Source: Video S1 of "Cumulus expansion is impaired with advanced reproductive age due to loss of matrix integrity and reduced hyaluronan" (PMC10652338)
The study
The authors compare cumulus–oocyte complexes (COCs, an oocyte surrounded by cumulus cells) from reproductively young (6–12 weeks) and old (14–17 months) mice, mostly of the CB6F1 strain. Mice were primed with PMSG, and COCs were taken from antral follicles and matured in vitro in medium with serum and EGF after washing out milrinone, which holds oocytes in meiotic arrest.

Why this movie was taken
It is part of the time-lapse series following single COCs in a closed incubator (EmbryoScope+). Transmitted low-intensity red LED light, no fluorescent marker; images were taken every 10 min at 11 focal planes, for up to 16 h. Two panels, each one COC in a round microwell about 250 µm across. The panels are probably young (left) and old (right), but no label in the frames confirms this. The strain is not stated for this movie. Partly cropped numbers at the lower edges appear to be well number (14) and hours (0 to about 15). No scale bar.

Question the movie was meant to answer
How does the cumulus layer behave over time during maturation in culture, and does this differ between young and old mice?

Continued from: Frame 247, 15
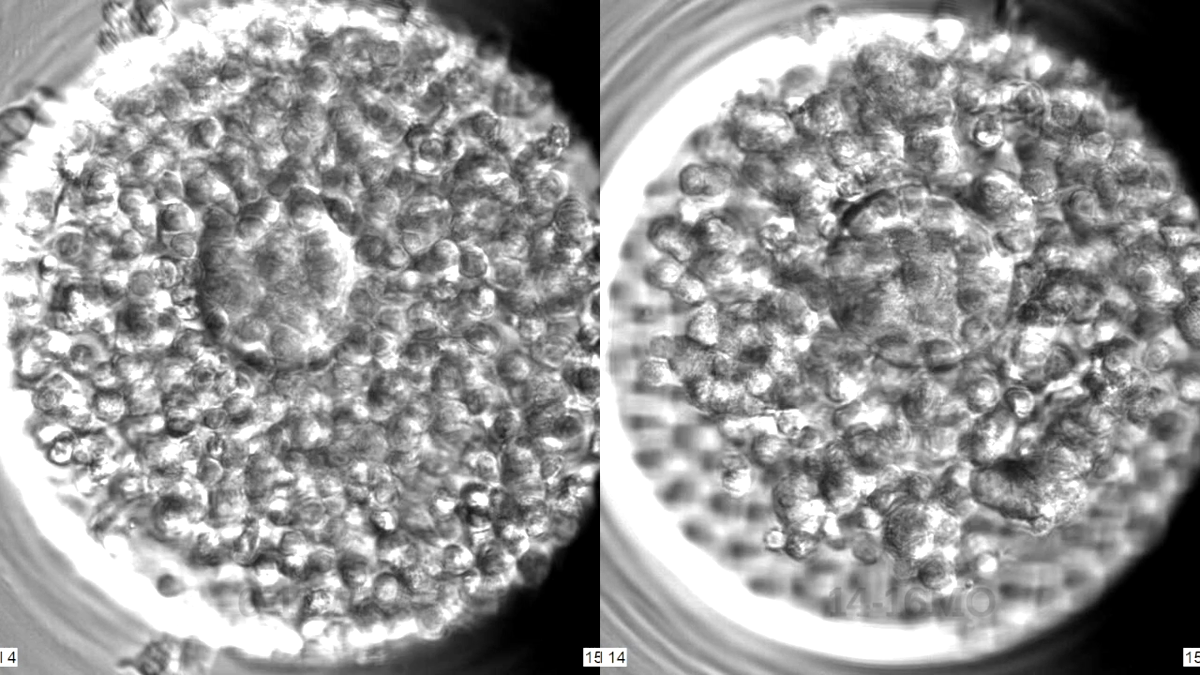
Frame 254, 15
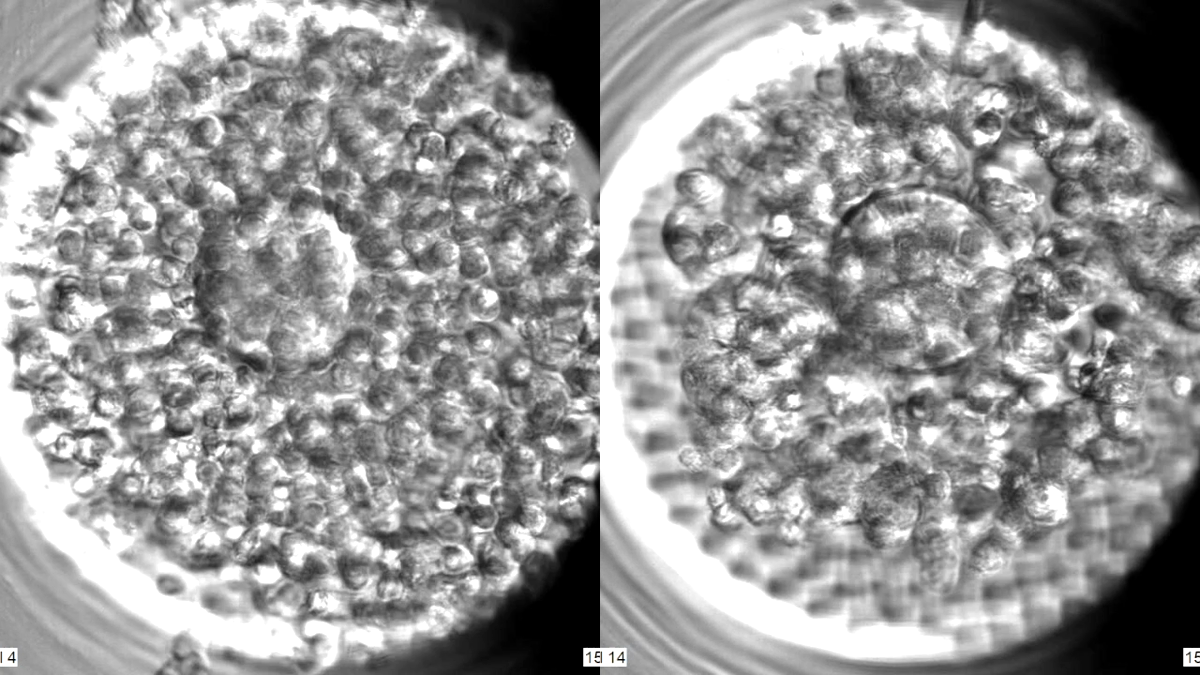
The old complex's cumulus coat keeps breaking into lumps while it is drawn away from its free flank and lower border. Its cells rearrange more between images than at any earlier time since the coat stopped rolling: the large smooth-edged aggregate rounds up, then is hard to recognise as smaller masses protrude below. On the opposite flank, cells crowd against or over the well wall and briefly look stretched, so adhesion there may be pulling on a soft, patchy matrix. Small dark bodies among them may be debris or dying cells.

Below the border that the coat vacates lies a blurred, close-packed layer with a brick-like look. It is probably cells that left the coat and now tile the floor out to the wall: the same floor was bare earlier, single blurred cells filled it over two hours, their spacing is about one cell diameter, and the pattern still changes between images. Blur and compression probably square off their outlines. Fixed floor texture would not build up in this way. The thinning coat and the filling floor are thus probably two sides of one process, cells escaping a failing matrix.

Corona cells still border part of the old zona. The young coat stays continuous and filled to its wall, with only small cell shifts. Neither oocyte shows a clear polar body.

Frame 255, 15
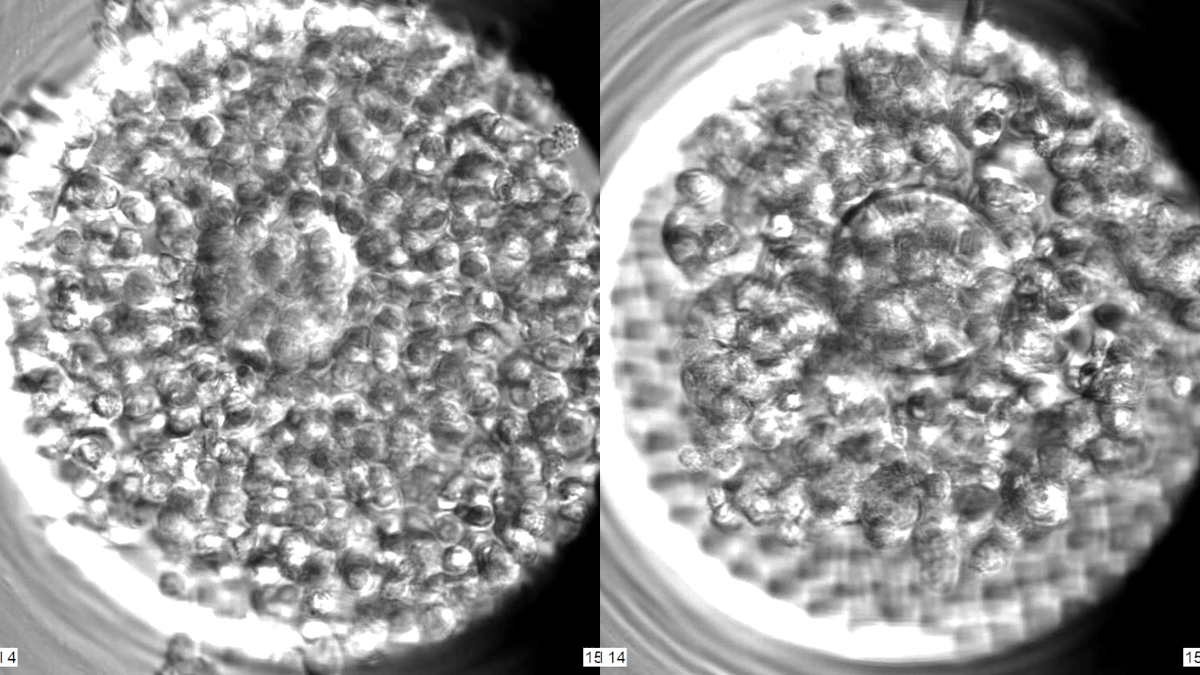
The young complex's cumulus coat has stopped widening and its cells nearly hold still. In this last ten-minute step neighbouring cells shift only slightly, and rounded cells still cover parts of the oocyte's margin, so its outline is broken, through small movements or view. The layer remains continuous out to the wall, and a cell in the clear strip at the lower border barely moves. A hyaluronan matrix probably still holds the cells together, with the well also limiting their spread. One young rim cell beside the wall is distinctly knobbly, as a blebbing cell would be, so rough cells are not unique to the old complex and cannot by themselves mark age.

The old complex shows no new image here: it is identical down to its smallest particles, because the two complexes' images do not refresh together. This stillness says nothing about whether its coat has settled; in its last new image the coat was still breaking up. No polar body is distinguishable in either oocyte, so expansion cannot be linked to meiotic completion here.

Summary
The cumulus cells respond to EGF and serum, probably by building a crosslinked hyaluronan matrix that pushes them apart; the movie has no hyaluronan label. Both coats are compact at 0 h. By about 2–5 h their rim cells round up and separate, and steady widening is under way in both by about 4–5 h, at close to 1% every ten minutes until about 8.5 h, then half that by about 10 h. From 6 to 9 h loosening moves inward: radial files of inner cells, clear in the young coat at 7 h, mostly give way to separate rounded cells. The young coat nearly fills its well by about 9–10 h and then stays continuous. The old coat also expands, its loose cells turning with the complex as if held in a shared soft gel, and it plateaus at about 11–13 h. From just after 13 h cells appear on the floor beside it, without any shift of the complex, and by 15 h they tile the exposed floor while the coat breaks into lumps and gaps. Cumulus still borders both oocytes at the end. I could not firmly stage meiosis in either, although both were released from arrest.

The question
The movie answers this partly. Both coats loosen from the outside inward and widen together (compare 0, 5, 7 and 8 h): each is about 40% wider at 8 h, and the old one reaches about 50% by 12–13 h. The young coat ends larger, but it began thicker and is confined by its well. A weaker initial expansion in the old complex is therefore not shown, in line with similar expansion rates at both ages in another mouse study (PMC10239409). The difference is late cohesion. From 10 h the young cells keep an almost unchanged pattern between images, while the old pattern changes more and more from about 10 h to the end, and cells leave the coat. Loss of matrix integrity is the likeliest reading; detachment to the well edge after about 12 h follows normal early expansion when proprotein convertases are blocked (PMC13419792). Persistent adhesion within lumps, pull from the wall or cell death could contribute. One complex per age cannot establish an ageing effect.

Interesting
1. The inner cells line up radially before they round up. Anchored corona cells may be stretched by swelling outer matrix, then released. I am moderately sure of the sequence, less of the cause. Test: label actin and hyaluronan, block hyaluronan synthesis, and measure dye transfer to the oocyte.

2. Cells reach the floor in both complexes at different stages: from the young one at about 1.5–6 h, as elongated streaks under a coat that stays whole, and from the old one at 13–15 h, as rounded cells while its coat fails. Some old rim cells turn knobbly beforehand, and a young one is knobbly at 15 h; blebbing can mean motility as well as death. I am fairly confident that these are cells, since the floor was bare before, but less sure whether they crawl or drop. Test: examine all 11 focal planes, track labelled nuclei with annexin V, and stain hyaluronan at 8, 12 and 15 h in many complexes.

3. The young oocyte's clear disc narrows by about one-sixth, from one side only, at about 8–9 h, near the usual time of first polar body extrusion and as expansion slows. It may be retraction from the zona, or merely cumulus covering that flank. Confidence is low. Test: label membrane and chromosomes and image in three dimensions.

